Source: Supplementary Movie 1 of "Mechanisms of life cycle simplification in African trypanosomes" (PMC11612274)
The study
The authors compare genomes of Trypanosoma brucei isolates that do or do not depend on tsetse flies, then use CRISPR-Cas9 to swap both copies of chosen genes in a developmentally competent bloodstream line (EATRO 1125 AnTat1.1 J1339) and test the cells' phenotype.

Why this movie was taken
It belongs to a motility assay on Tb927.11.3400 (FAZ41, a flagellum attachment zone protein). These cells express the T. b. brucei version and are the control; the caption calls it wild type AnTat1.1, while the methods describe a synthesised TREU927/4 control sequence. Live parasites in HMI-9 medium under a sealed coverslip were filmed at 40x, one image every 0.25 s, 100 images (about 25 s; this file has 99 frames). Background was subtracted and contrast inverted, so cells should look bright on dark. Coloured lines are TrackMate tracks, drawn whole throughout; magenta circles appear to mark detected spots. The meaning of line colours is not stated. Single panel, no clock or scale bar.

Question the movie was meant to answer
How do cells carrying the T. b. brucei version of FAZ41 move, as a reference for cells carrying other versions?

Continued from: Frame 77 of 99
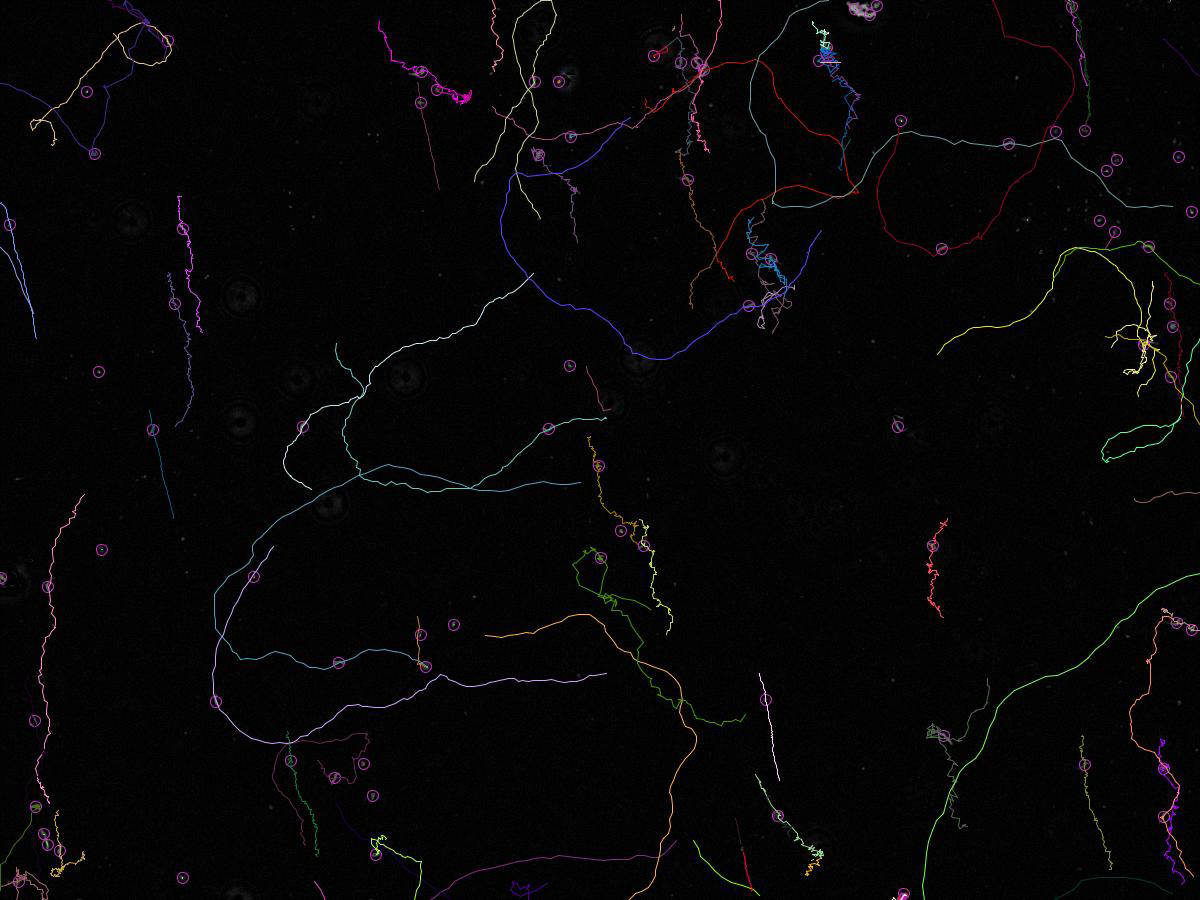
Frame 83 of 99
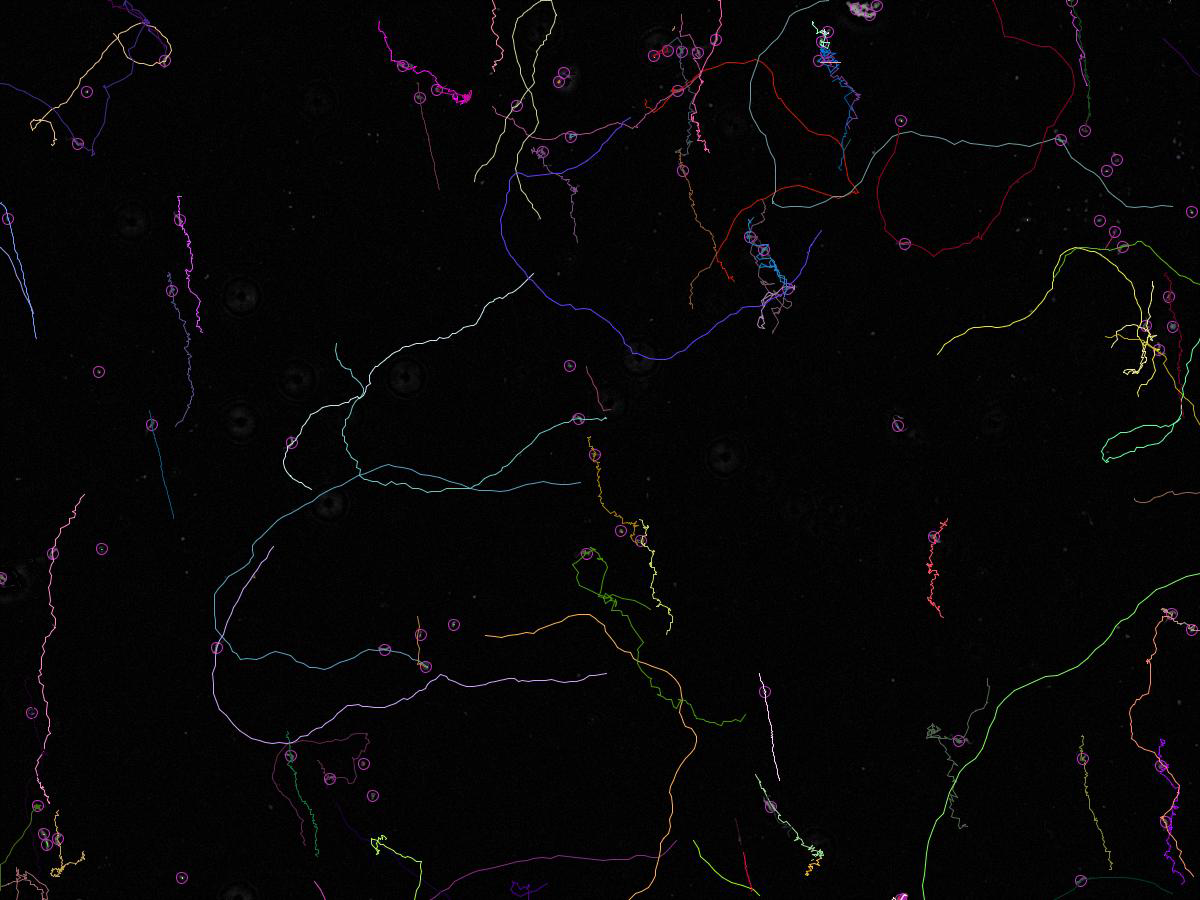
The upper parasite that gained thrust early, stalled at a corner and recovered now loses pace again. As it crosses a slower swimmer it falls from about eight times drift to a third of that or less for most of the interval, while an elongated cell keeping the slower swimmer's heading and pace moves off beyond the crossing. It is probably the same cell throughout, because the slowed spot continues its line. Contact, weak beating or a tilt could explain the loss; the timing alone cannot show that the encounter caused it.

The wide-looping parasite keeps its recovered thrust. It dips for only a step or two as it rounds the bottom of its loop, which body bending alone could produce, and otherwise holds about eight times drift.

Toward the left, one swimmer covers about eight times drift across the current, while another does slightly better, partly carried by it. The other upper parasite slows modestly as it nears a nearly fixed spot, where their circles overlap. The ragged cell makes only a small sideways advance, so its thrust remains weak. The earlier sharply turned cell holds an even pace past the jittery pair.

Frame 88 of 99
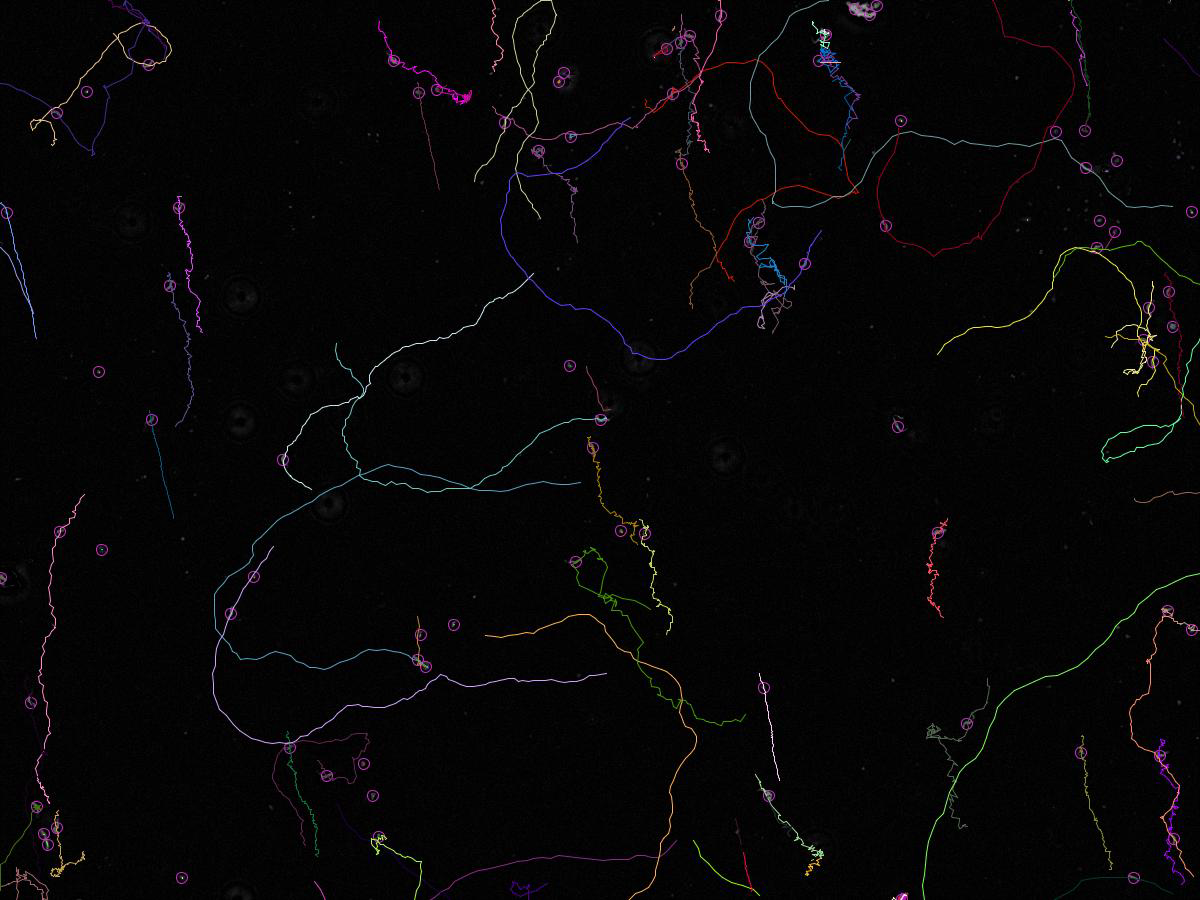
The wide-looping parasite loses thrust briefly for a second time. It swims at about eight times drift for most of the interval, then within the last half second drops to two or three times, as it turns from crossing the current to heading partly with it. This slowdown at a bend fits forward waves giving way to weak, asymmetric or reversed beating, though drag against the glass or a tilt could look the same.

Close encounters do not stop every swimmer. One upper parasite leaves the nearly fixed spot almost immediately and continues on a new diagonal against the drift, at about eight times its pace. Its former partner, slow since it crossed another swimmer, still makes only two or three times drift. The earlier sharply turned cell swims on at about six times drift, in line with its earlier path; it never came close enough to the jittery pair for the two to be confused.

At the upper left, another cell runs away from a bend at about eight times drift. The ragged cell manages only about three times drift, but partly against the flow, so it still generates some thrust.

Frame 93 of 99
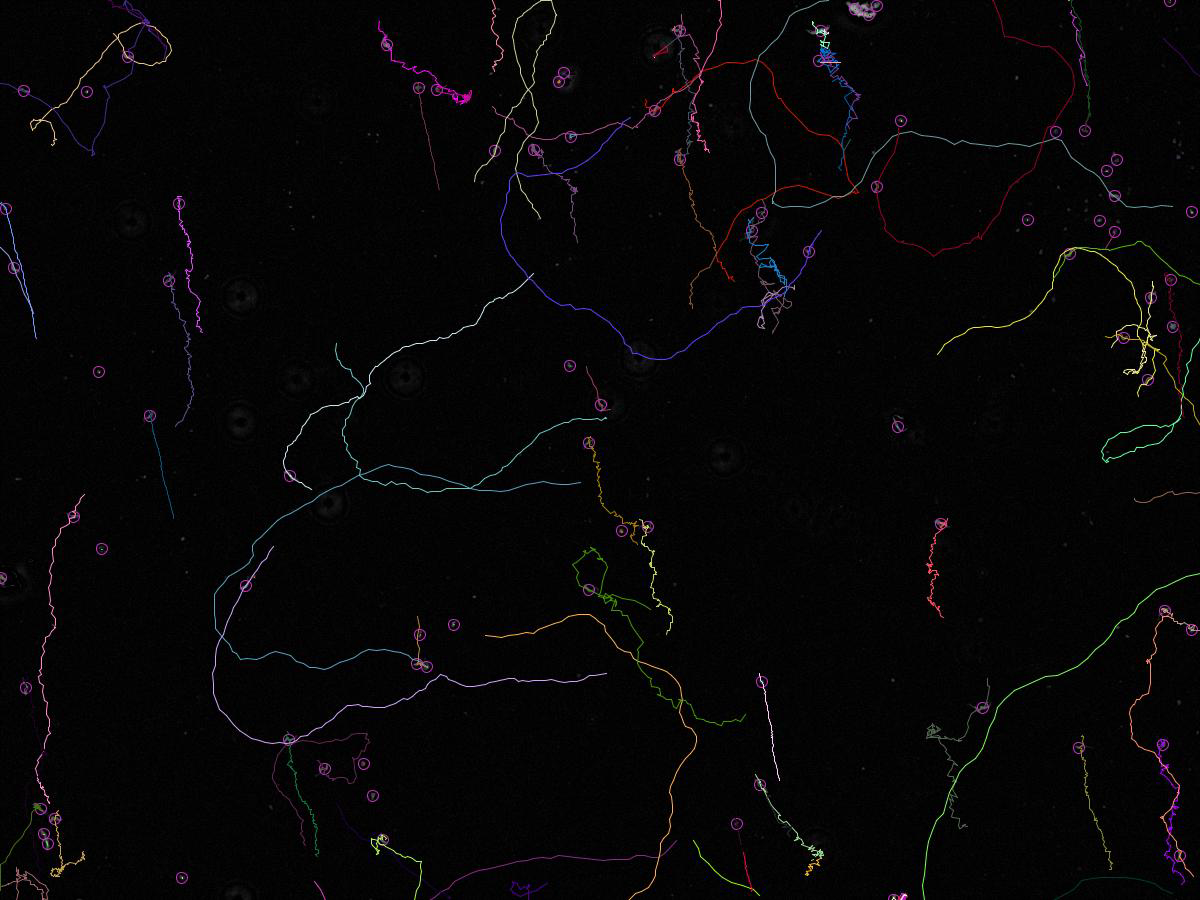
Thrust returns in the control line's two most variable swimmers and lapses in two of its steadiest. The wide-looping parasite picks up again at once, covering about eight times the drift distance; it heads with the current, but drift supplies only a small share. The ragged cell finally breaks from its stall, netting about six times the drift distance against the flow, so its flagellum must be producing effective forward thrust, probably through more sustained tip-to-base waves.

The fast swimmer followed from near the centre since the start now reaches a fixed spot and stays beside it, netting no more than drift for over a second. In other work, a trypanosome that struck an obstacle head-on halted while its flagellum kept beating (PMC4752354), so this may be blocked travel or adhesion rather than a lost beat. The earlier sharply turned cell also slows sharply, with no neighbour near, having gone undetected for a moment; weak beating, contact with the glass or a tilt could explain that.

The upper parasite that passed the fixed spot holds about eight times drift against the current, so thrust persists in some cells while it flickers in others.

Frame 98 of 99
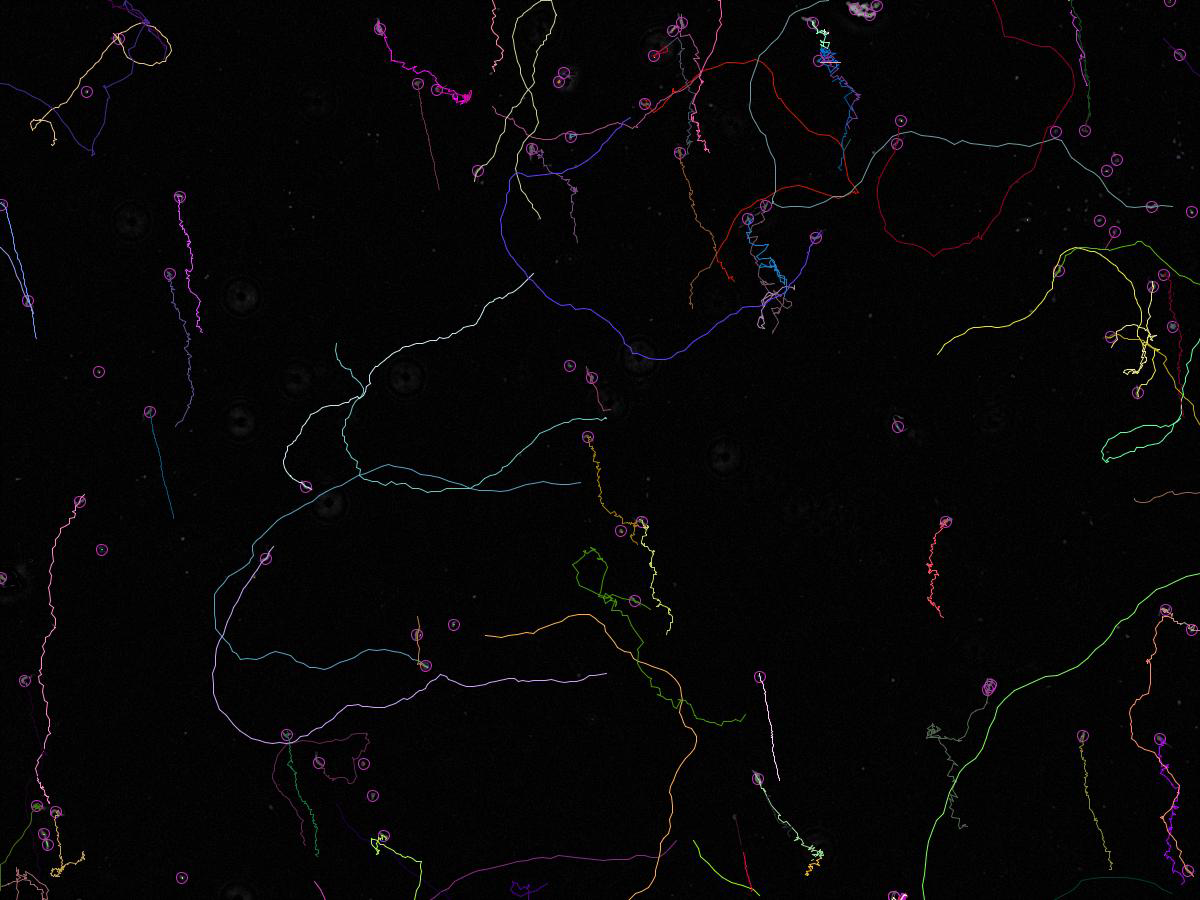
The two most variable swimmers now sustain their recoveries, which supports reversible lapses in thrust rather than motor failure. The wide-looping parasite and the ragged cell each cover about ten times the drift distance, the ragged cell mostly across the flow, on its straightest recent stretch. Probably tip-to-base waves have become dominant again, so the bends of the tethered flagellum add up instead of cancelling.

The fast swimmer that had stopped beside a fixed spot probably also resumes: a cell leaves that spot at about seven times drift, roughly at right angles to the approach, while the spot stays. The earlier sharply turned cell has not recovered, netting only three or four times drift, mostly in the current's direction. Nor has the upper parasite that slowed after a crossing. The other upper parasite bends from its diagonal to a course across the flow at about eight times drift, another turn without a stop. The jittery pair still only drifts.

This *T. b. brucei* FAZ41 baseline therefore combines steady swimmers, intermittent swimmers and near-stationary cells. Judging another version requires comparing whole distributions of speed and persistence; this control alone cannot show what FAZ41 contributes.

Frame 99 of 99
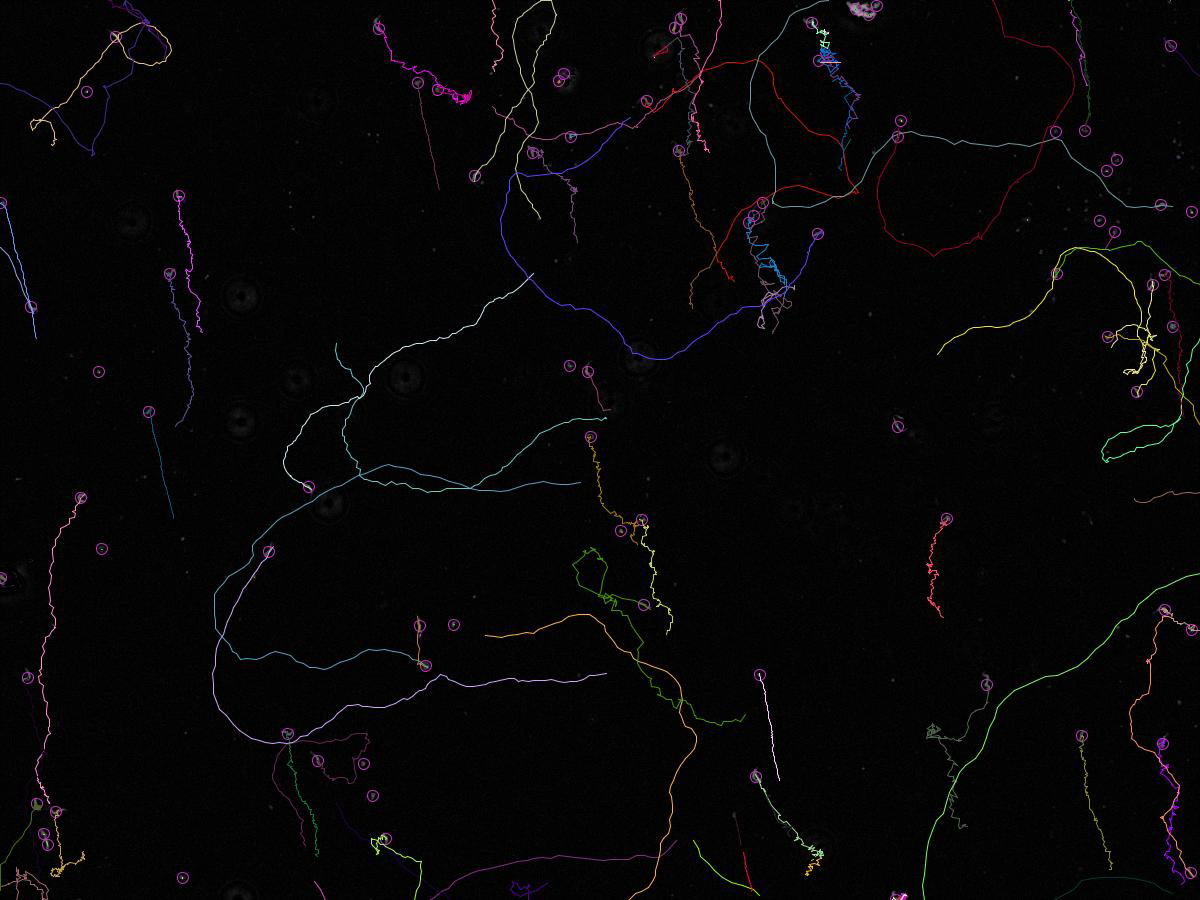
The control cells keep the states they were in a quarter second ago, as expected over one sampling step: the ragged and wide-looping parasites and the faster upper swimmer each advance about seven to ten times drift, so their flagella are still supplying thrust. The earlier sharply turned cell and the slowed upper parasite move less, and the jittery pair shifts without a run.

One weakly moving cell toward the lower right warns about reading jitter. Several overlapping detections on it collapse to one on a small, curved body. That is too fast for division, and probably the detector was splitting a bent cell. Body bending driven by the tethered flagellum could likewise shift detected centres, so part of the jaggedness in other tracks may be beating or detection error rather than travel.

The movie ends with steady, intermittent and near-stationary cells coexisting. Several lapses in thrust proved reversible, but the recording stops before showing whether the two slowed swimmers recover.

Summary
Each bloodstream-form trypanosome swims with one flagellum tethered along its body. From other work, tip-to-base waves pull it forward and base-to-tip waves reorient it (PMC4752354); the beat is unresolved here. For about 24.5 s the population stayed mixed: persistent swimmers, intermittent swimmers, jittery weak movers, passively drifting spots and fixed spots. About a third of the spots followed from the start never moved and are probably debris or stuck cells. Several cells swam against a slow fluid drift, so flagella supplied their thrust.

- About 5–7 s: one cell slowed, turned sharply and regained pace. A weak mover, already speeding up, passed a drifting neighbour and ran on at about eight times drift.
- About 10–13 s: that runner nearly stopped at a sharp corner for about 1.25 s, and a second upper cell paused for half a second; both then reached nine or ten times drift.
- About 15–24.5 s: the former runner lapsed and recovered, then slowed again from about 19.5 s and stayed slow. A looping cell lost thrust near 17 s and briefly near 21.5 s, recovering both times. A ragged cell stalled, then swam strongly from about 22–23 s. From about 22 s the central fast swimmer stopped beside a fixed spot for over a second, then probably left on a new heading.

Probably forward waves lapsed and returned, but tilting or glass contact could contribute.

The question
Control cells with the *T. b. brucei* FAZ41 can swim persistently, at roughly five to ten times drift speed, and can turn either smoothly without stopping or sharply with a slowdown. Many others jitter with little net gain beyond drift. Persistent swimming shows in frames 6–15 and 28–41, slow-turn-run in frames 18–28 and 42–54, and reversible lapses in frames 60–98.

The movie answers partly. It gives a clear descriptive baseline, but without a scale bar only relative speeds are available, and the drift used as the yardstick itself slows by about a third during the film. Cells enter and leave view, and drawn tracks can swap cells where two cross, as at frames 20–24. The beat is invisible, and one control cannot show what FAZ41 contributes.

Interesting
1. Jitter without travel. Several jittery cells, including one close pair, end only about as far along the drift as smooth, apparently passive spots (frames 1 and 99). Their beating may cancel, or detection error on bent bodies may mimic it. The small net gain is fairly certain; the cause is not. High-speed imaging of labelled flagella, with dead cells or beads as drift controls, would separate these.

2. Thrust lapses and returns. The looping cell slows around frames 67–71 and 87–88 and recovers each time; another upper cell nearly stops around frame 64 without a sharp turn. Beating may switch modes, perhaps under local signalling control, or travel may be blocked while beating continues. Moderately sure of the pattern, unsure of the mechanism. Filming at hundreds of frames per second with focal depth tracking, at different distances from the glass, would test it.

3. Two ways to turn. Some cells nearly stop at corners (frames 42–47), whereas the same cell later bends at nearly full pace (frames 70–77). Wave reversal and asymmetric beating might produce these respectively. This is tentative; relate wave direction to turn angle and speed in many cells.

